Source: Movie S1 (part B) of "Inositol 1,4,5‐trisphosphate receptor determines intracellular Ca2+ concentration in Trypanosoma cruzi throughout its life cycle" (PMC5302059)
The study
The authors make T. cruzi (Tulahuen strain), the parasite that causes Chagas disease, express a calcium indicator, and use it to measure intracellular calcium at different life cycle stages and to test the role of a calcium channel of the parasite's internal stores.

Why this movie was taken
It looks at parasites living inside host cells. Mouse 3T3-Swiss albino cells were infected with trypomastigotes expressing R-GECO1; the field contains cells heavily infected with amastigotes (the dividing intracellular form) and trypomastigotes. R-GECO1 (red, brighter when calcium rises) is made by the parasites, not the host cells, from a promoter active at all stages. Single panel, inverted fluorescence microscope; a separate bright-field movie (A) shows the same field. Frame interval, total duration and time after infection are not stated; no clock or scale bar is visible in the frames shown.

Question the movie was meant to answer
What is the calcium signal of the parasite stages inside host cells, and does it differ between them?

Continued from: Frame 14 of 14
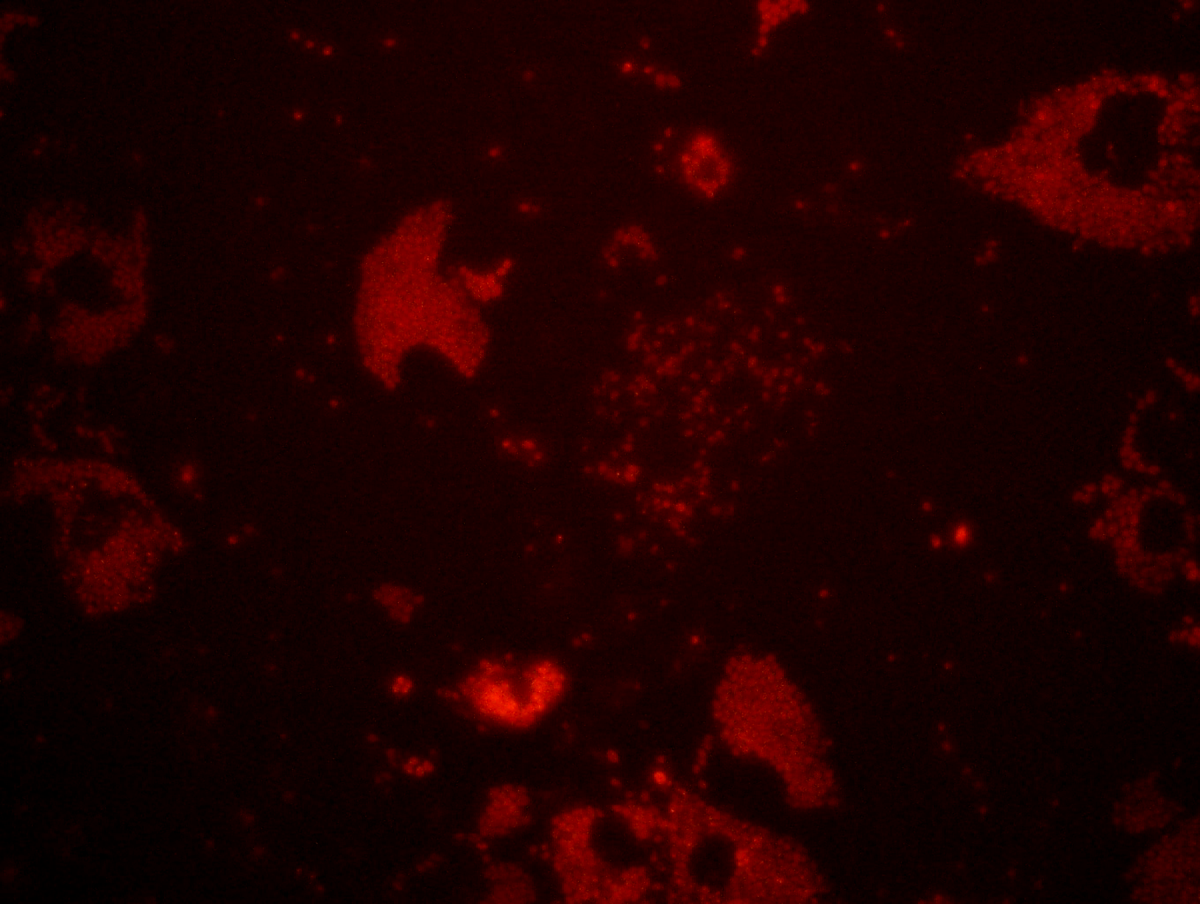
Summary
*T. cruzi* amastigotes multiply in the host cytosol, and R-GECO1 light from each parasite depends on its calcium, which entry, store release and pumping set together. From frame 1 to frame 14 (no time scale is given), the packed amastigotes kept their places around host nuclei, and the mean signal of each infected cell varied by no more than about 3%. No wave or flash crossed any infected cell, so calcium was probably held near a resting balance, although spikes between frames would be missed. The brightest cluster, in a rounded-up host cell, stayed bright throughout.

The central host cell behaved differently. Its visible bodies were already shifting by frame 3 and continued to frame 14, mostly by a fraction of a body width at a time, without leaving the group's outline. The companion bright-field movie of the same field shows that this cell is not loosely filled: it is crammed with moving parasites around a still nucleus. Its published legend names trypomastigotes moving intensely in the host cell. A few parasites at the margin of another infected cell also changed places. I saw no parasites burst out.

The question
The movie with its bright-field companion largely answers this. Amastigotes give a clear, sustained R-GECO1 signal without visible spiking. In packed amastigote cells, parasites seen in bright field and R-GECO1 spots are similar in number; in the central cell fewer than half as many spots as parasites can be made out. The whole cell gives about a quarter of the light per area of the most tightly packed cells, and its tip, full of moving parasites, gives about 5% or less. That fits lower calcium in trypomastigotes than in amastigotes, and thin packing does not explain it. It is not proof: indicator amount and cytoplasmic volume may differ between stages, and the two movies were not necessarily taken at the same instant. Motion blur would spread the light but not remove it. No parasite visibly changes stage, and no absolute calcium level can be read.

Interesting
First, bright, round bodies sit among dim, motile parasites in one host cell. They could be amastigotes that have not yet converted, since both stages can share a host cell (PMC7112235), or trypomastigotes with higher calcium. I am fairly sure of the mixture, less of the identities; a stage-specific surface marker imaged with R-GECO1 would tell.

Second, signal is fairly even within many packed cells but differs between them, most strikingly in the bright cluster. That host cell is phase-bright and rounded, so stacked parasites are a simple explanation; raised parasite calcium in a failing host cell is another. A calcium-insensitive reference protein, confocal sections and a viability dye would test this.

Third, the brightest isolated body creeps toward its nearly stationary neighbour between frames 1 and 14, by a little less than one parasite spacing, staying bright. Bright field shows phase-bright ovals here over a host cell with no parasites visible inside it, so they are probably extracellular, perhaps rounded parasites with raised calcium or fluorescent remnants. I am sure of the shift, unsure of its meaning; a viability dye would help.

